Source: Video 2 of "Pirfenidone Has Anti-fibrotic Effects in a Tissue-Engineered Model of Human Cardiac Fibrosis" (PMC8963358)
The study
The authors mix human iPS cell-derived cardiomyocytes (iPS-CM) and human fetal cardiac fibroblasts (hfCF) in a light-crosslinked gelatin methacryloyl (GelMA) hydrogel to make cardiac tissue constructs, then use these to study fibrosis and test a drug.

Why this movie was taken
It belongs to the set-up experiments, in which cell density (10, 28 or 50 million cells/mL) and the iPS-CM to hfCF ratio were varied and beating was monitored. By file number and caption order, this one is a construct with 10 million cells/mL, 70% iPS-CM and 30% hfCF, in 7.5% GelMA, at day 6 after fabrication; no label in the frames confirms this. No TGF-β1 or drug had been added, as treatments start at day 7. Single grey-scale panel, apparently transmitted light, with no fluorescent marker described. No clock or scale bar is visible in the frames supplied; frame interval and scale are not stated.

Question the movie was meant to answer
Is there any contraction in this construct, and if so, where and how is it coordinated in space and time?

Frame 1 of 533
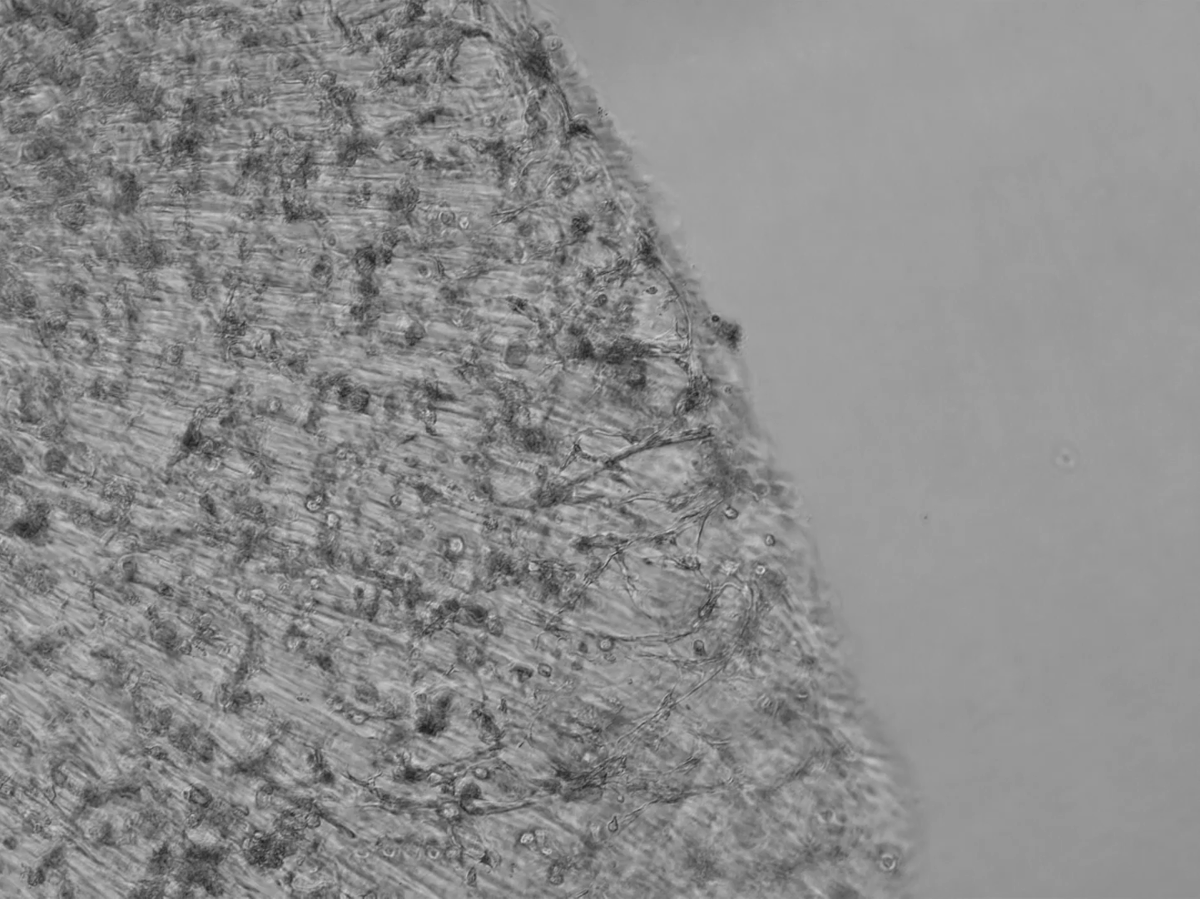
This construct is a small piece of engineered heart tissue: human iPS-derived cardiomyocytes and fetal cardiac fibroblasts held in crosslinked GelMA, whose gelatin backbone offers adhesion sites and can be cleaved by cell proteases. In cardiomyocytes generally, each action potential admits calcium, which triggers release from the sarcoplasmic reticulum and sarcomere shortening; gap junctions carry the excitation to neighbours, and adhesions pass the force into the matrix. Fibroblasts spread, remodel the gel and can bridge myocyte groups, though they do not beat themselves. The movie asks whether, six days after fabrication, cells at this low density have connected well enough to contract, and whether they do so together or as separate foci.

The cells have only partly built a network. Near the free margin, long, branched cells or cell strands reach through the gel and join small clusters, and some run along the edge, probably where oxygen, nutrients and room to spread are best. Deeper in, many clusters look compact and separated, with scattered rounded cells that may be unspread or dying. Fine parallel streaks could be aligned cells or gel texture. Without markers, the elongated cells are only probably fibroblasts, and one still frame cannot show beating.

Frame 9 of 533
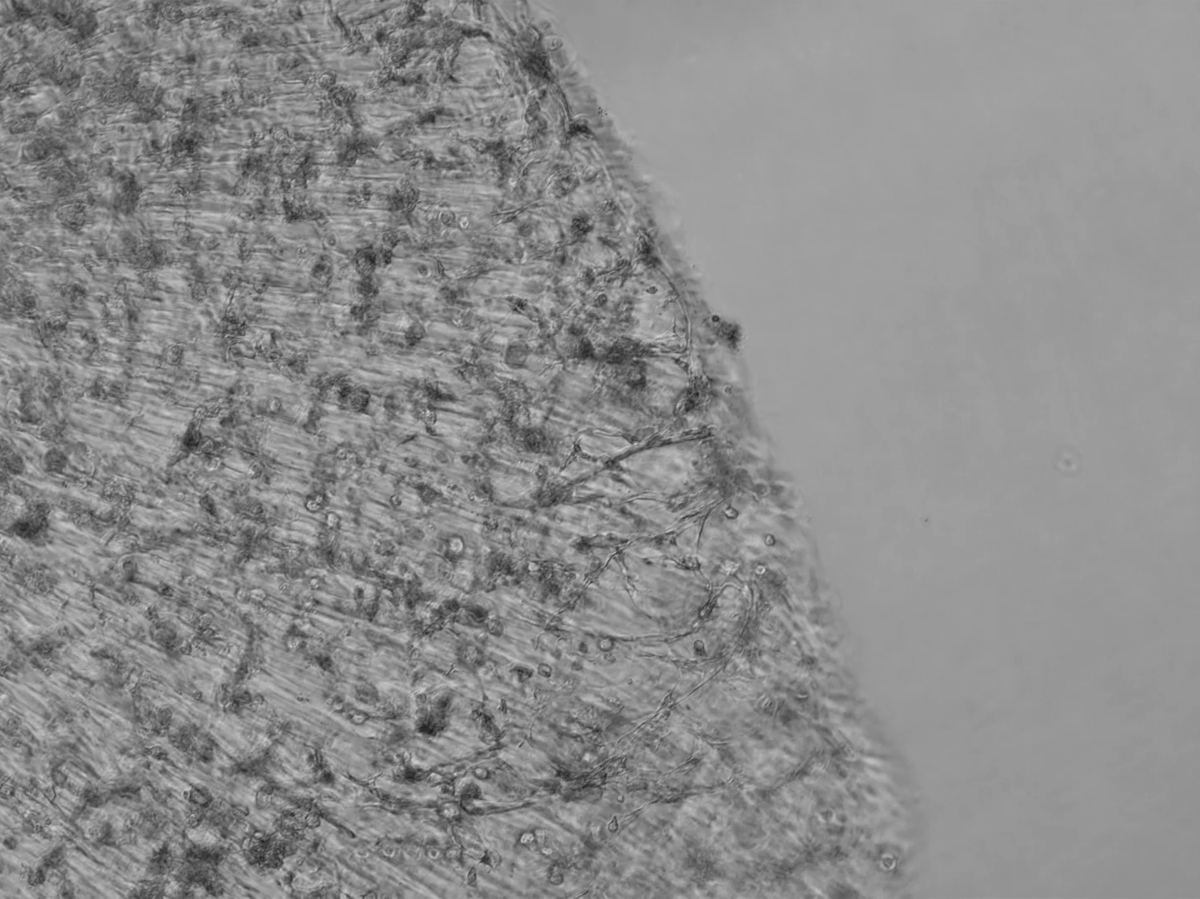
A group of cardiomyocytes beside the margin begins to shorten. From about frame 6 a thin process strung between a dense cluster and the gel edge is drawn inward toward that cluster, while the branched strands below it, the rounded cells and the margin as a whole hold their places. A second site, in a compact cluster far deeper in the gel, starts to move at about the same moment, but by less.

This onset, rapid and confined to a few cells, fits an action potential raising cytosolic calcium and engaging the sarcomeres, although neither voltage nor calcium is reported here. The process is probably the visible lever because it lies in open, thinly populated gel and is free to bend, while cells packed into the matrix have little room to shorten. Two sites starting together could mean shared excitation or chance; one event cannot tell. The speck drifting in the medium follows its own course, so flow is not what moves the process.

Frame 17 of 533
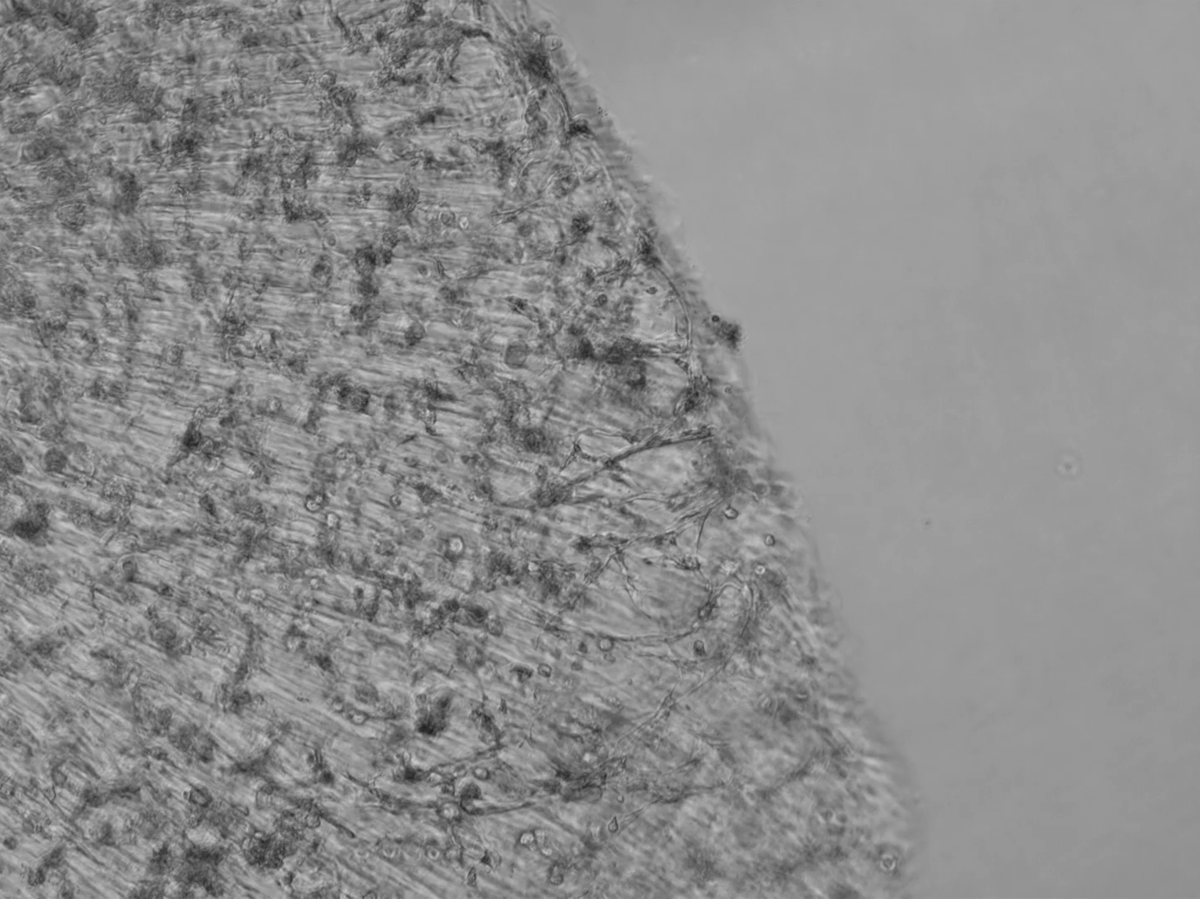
The marginal cardiomyocyte group completes one twitch and relaxes. The process beside the dense cluster reaches its furthest inward position near frame 11 and has nearly returned by frame 17, and the deep cluster that began moving with it also returns. Shortening and recoil together occupy roughly ten frames.

The recoil is as informative as the pull: a drifting gel or a crawling cell would not go back to the same place this quickly, whereas cardiomyocytes relax as calcium is pumped back into the sarcoplasmic reticulum and crossbridges detach, with the stretched matrix helping to restore their length. At ordinary video rate the twitch would last about a third of a second, which is plausible for these cells. The branched strands nearby keep their shape, so this force is spent within a short distance, and most of the field shows no matching movement.

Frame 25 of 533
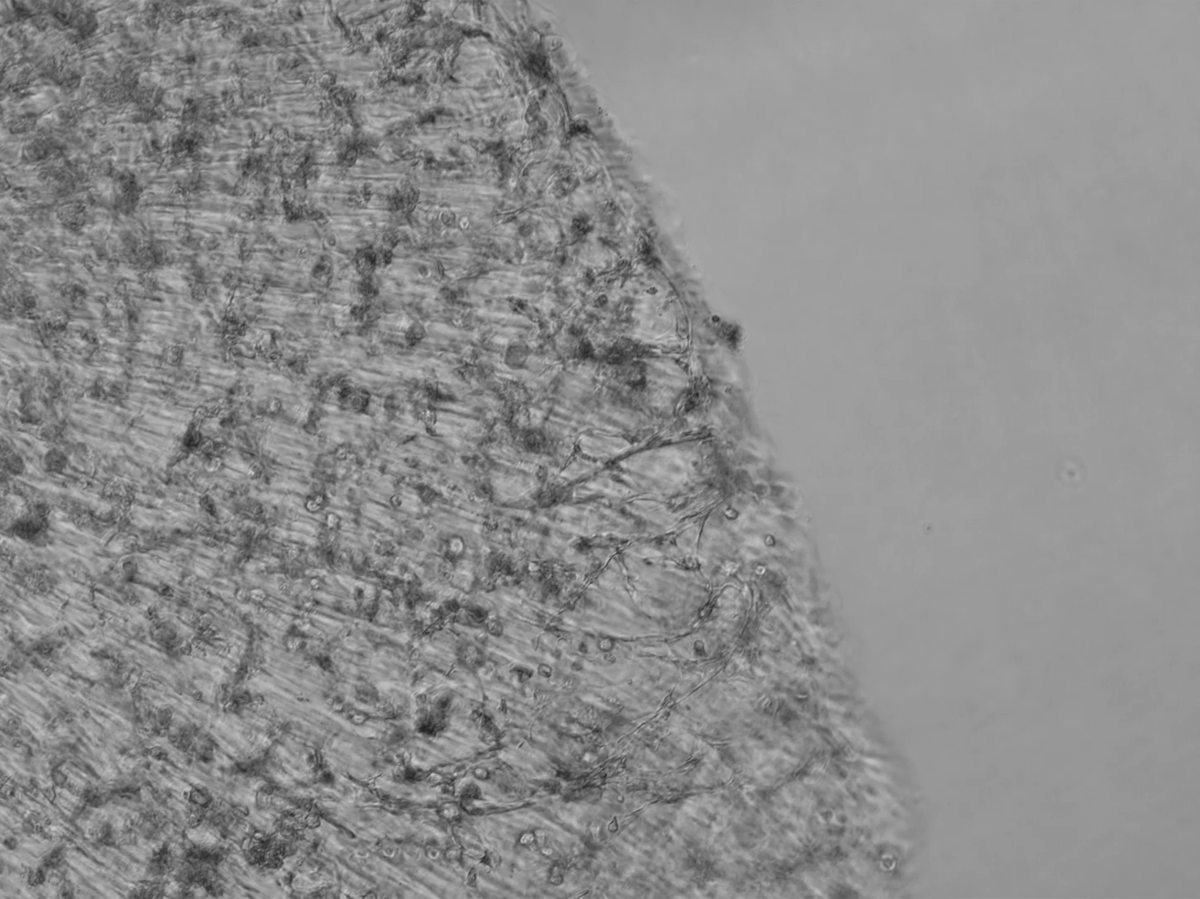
A different group of cardiomyocytes now takes its turn. A cluster deep in the gel, far from both sites that have just relaxed, starts to shift at about frame 18 and is furthest displaced around frames 21 to 24, while the marginal process and the first deep cluster stay at rest. The construct therefore holds at least two rhythms out of step, which suggests that excitation is not passing through the whole tissue: a shared wave at the usual cardiac conduction speeds would reach all three sites almost together.

The whole tissue also blurs and then sharpens again, worst around frames 21 to 23. Because all cells soften together, whether they beat or not, this is an imaging change, not contraction, and the crisper strands do not report a biological event. The cluster's displacement is local and directed, so the blur does not account for it.

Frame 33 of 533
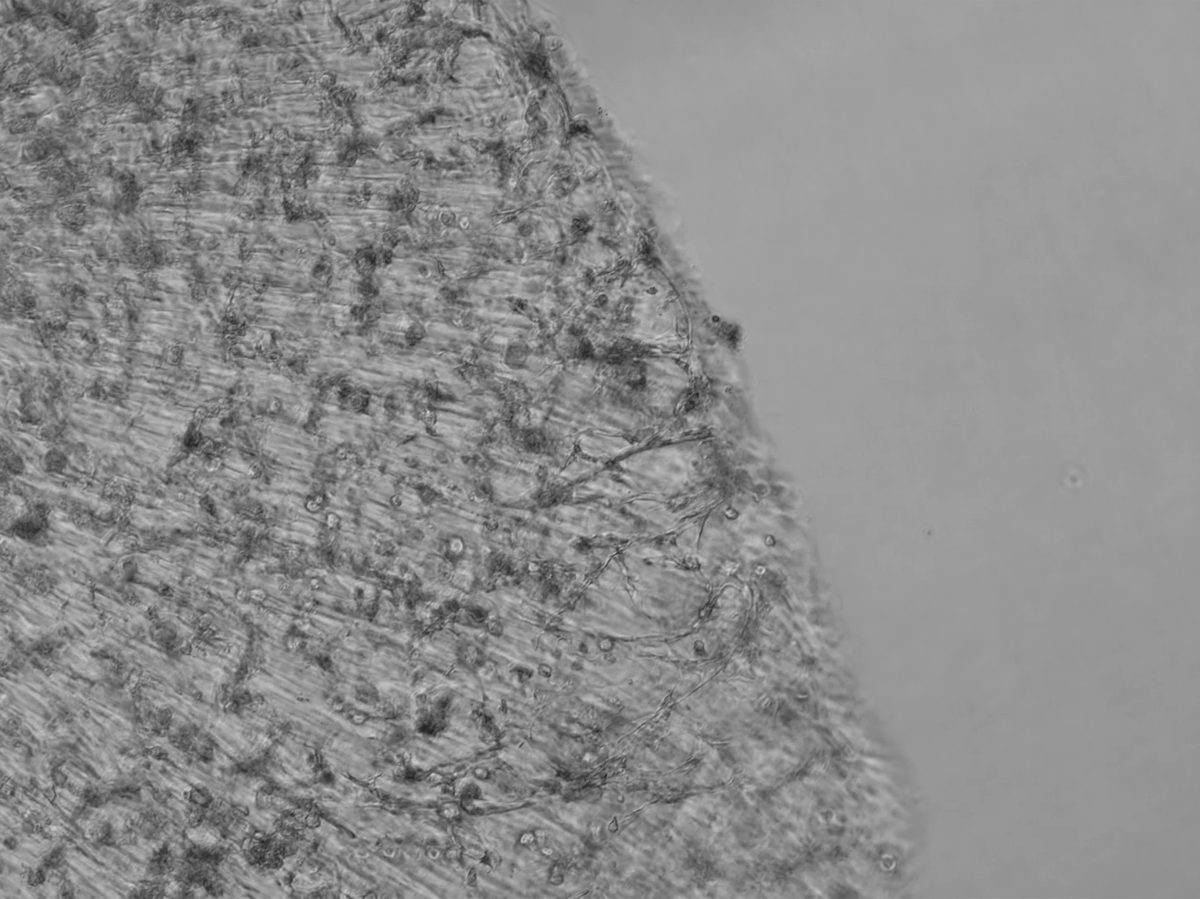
The second deep cluster relaxes, returning close to its starting position by about frame 28, and the three sites seen beating so far are then all at rest. The marginal process has not moved again since its first twitch, so its cardiomyocytes are in the pause between beats. In iPS-derived cardiomyocytes this is when the immature membrane depolarises slowly toward the next action potential.

The tissue regains most of the sharpness it lost, which confirms that the softening was temporary and unrelated to contraction. Each active site has so far contracted and recovered within its own small neighbourhood, while the strands and rounded cells between the sites keep their spacing. At this low density, stretches of gel probably separate the clusters enough to limit gap-junction contact, leaving each to follow its own pacemaker cells; one beat apiece is still too little to establish a rhythm.

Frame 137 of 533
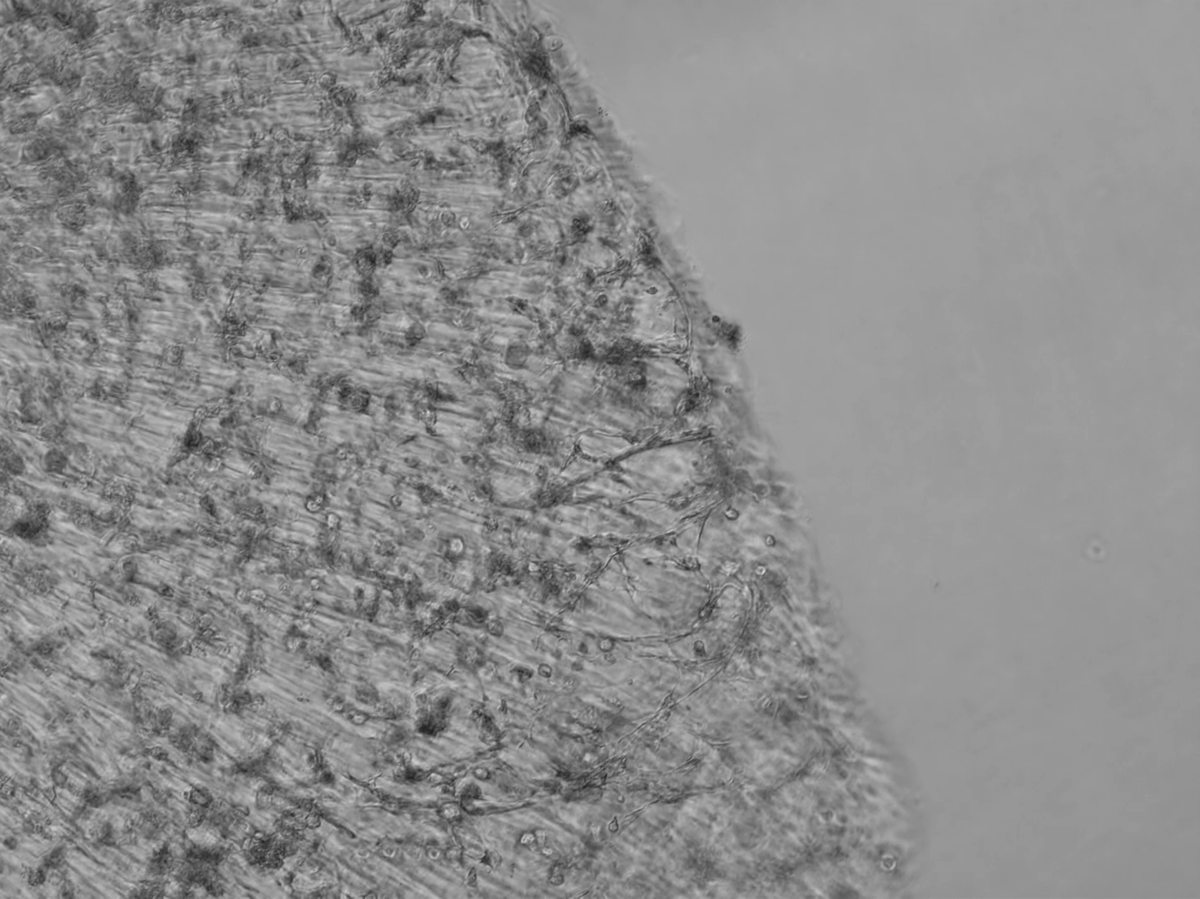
The construct beats at several places, each with its own timing. The marginal group pulls its process inward again at about frames 41, 72, 103 and 135, so a rhythm of roughly 31 to 35 frames is established and frame 137 falls within a twitch. The first deep cluster runs at a similar rate, starting near 37, 66, 102 and 134, together with a partner site nearby; the second deep cluster is slower, near 50, 85 and 123. These separate clocks are what poorly connected pacemaking groups would produce.

Other groups contract more slowly. A cluster well inside the gel shortens abruptly at about frame 51 and takes almost 40 frames to relax; one near the margin holds from about 71 to 98; another, below the forked strand, starts near 125. Their sharp onsets favour cardiomyocytes over fibroblast traction, which usually builds over minutes or longer, and a long action potential or slow calcium removal could prolong them. No net compaction appears.

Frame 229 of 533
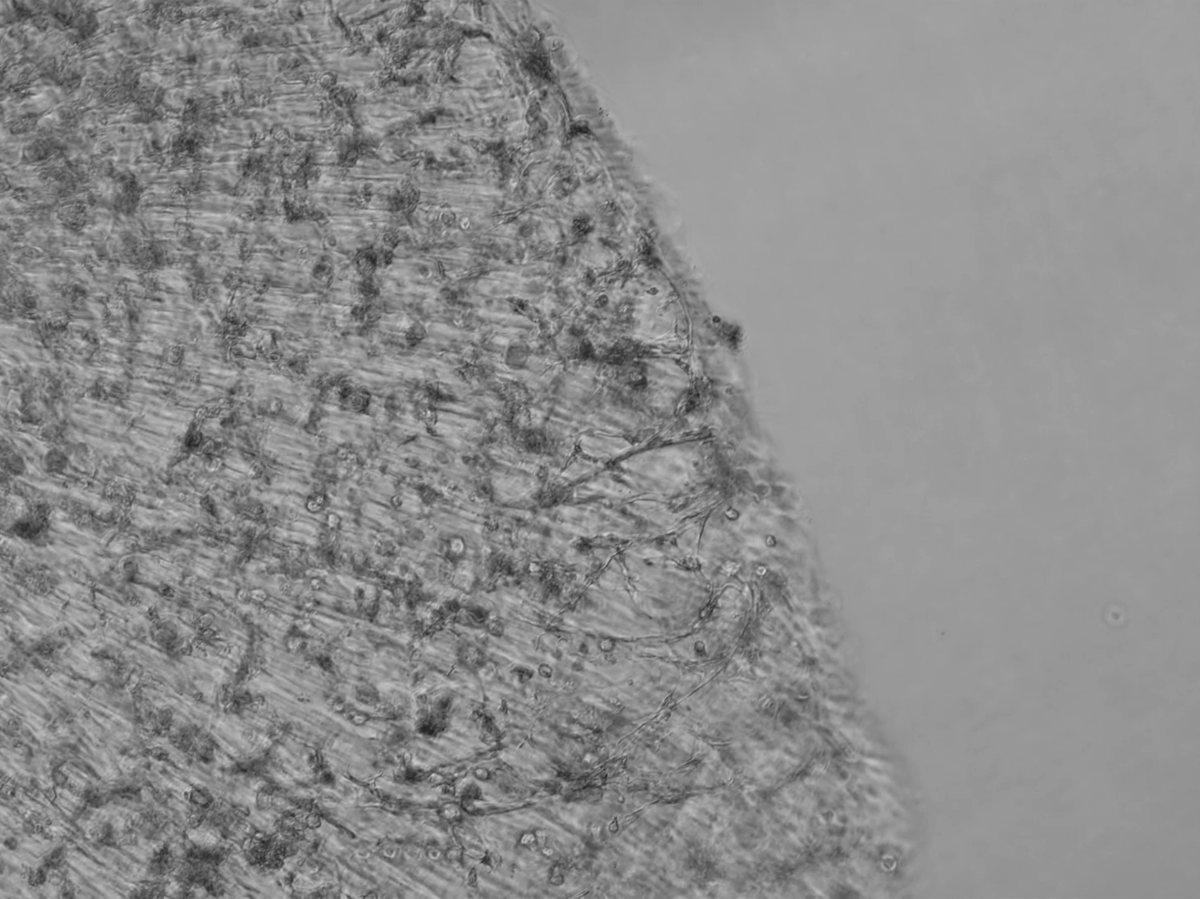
The separate rhythms continue without merging. The marginal group twitches near frames 166 and 196, the first deep cluster near 163, 196 and 227, and the second deep cluster near 154, 190 and 224. The slow group below the forked strand finishes relaxing by about 175, and another slow group on the margin stays contracted from about 160 to 205. A cluster far from the margin, which had made only one long contraction since the opening frames, begins to move again near 205.

The forked strand is a useful local gauge. While the nearby process is pulled about three pixels on each beat, the strand moves no more than about a tenth to a fifth of a pixel, so the intervening gel absorbs nearly all the force. If the strand is fibroblastic it might still carry current: in rat-type test chains, a fibroblast placed between two cardiomyocytes lets excitation through but delays it more than tenfold [PMC3123623]. Whether such links exist here is not shown.

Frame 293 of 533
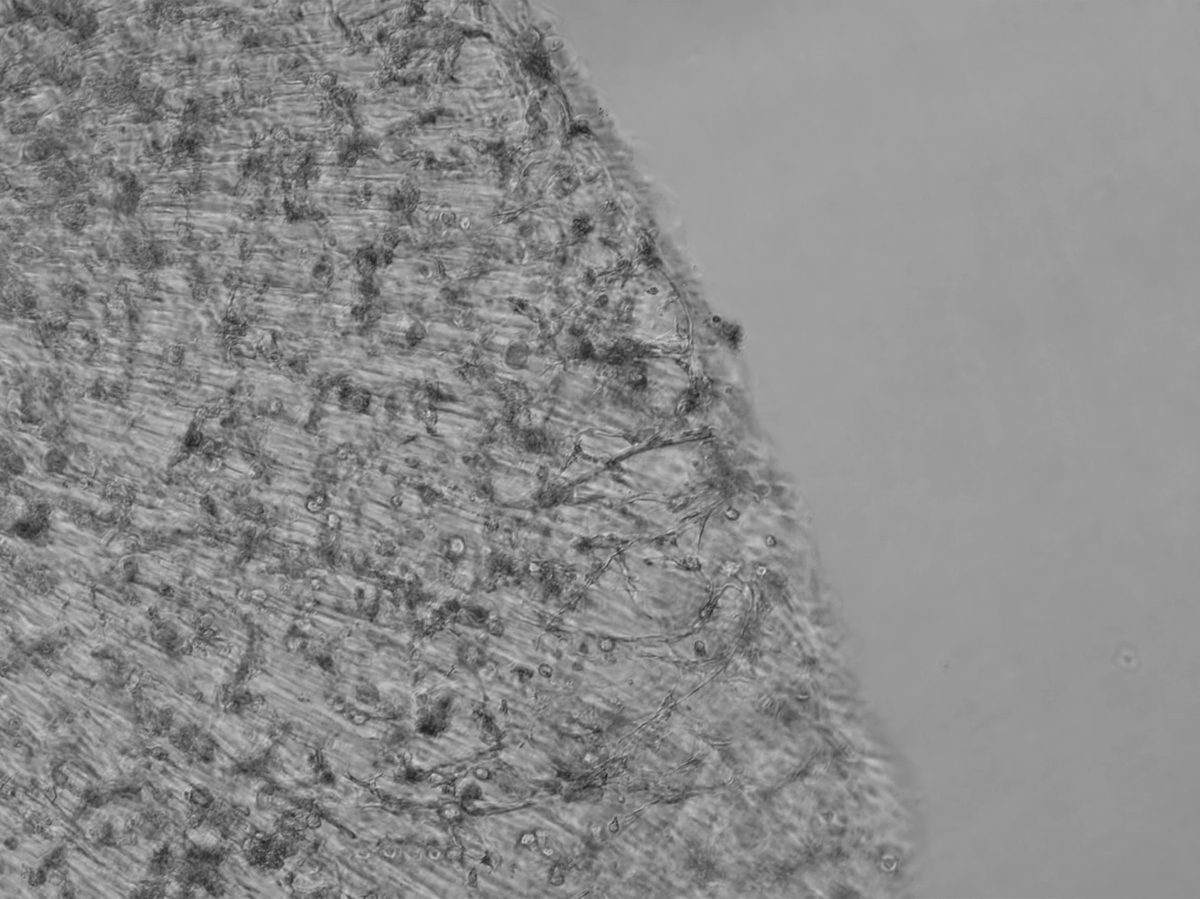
Two deep clusters now contract at the same moment, near frame 257, but this is a passing coincidence and not shared excitation. The slower one led the other by about nine frames near 154, then six, then three, and the gap has closed steadily because the two keep different intervals. The marginal group beats near 230 and 263, a few frames after the nearer-matched deep cluster, which beats again near 290. A further cell group, between the margin and the deep clusters, contracts near 259 and holds through the interval. Particles in the medium keep drifting one way, unaffected.

Cell spacing offers one probable reason for the independence. If this is the 10 million cells/mL construct, evenly dispersed cells would start with centres roughly 45 to 50 µm apart, farther than most rounded cells can bridge. Gap junctions would then form mainly where cells cluster or spread, giving small groups that excite themselves but few paths between groups.

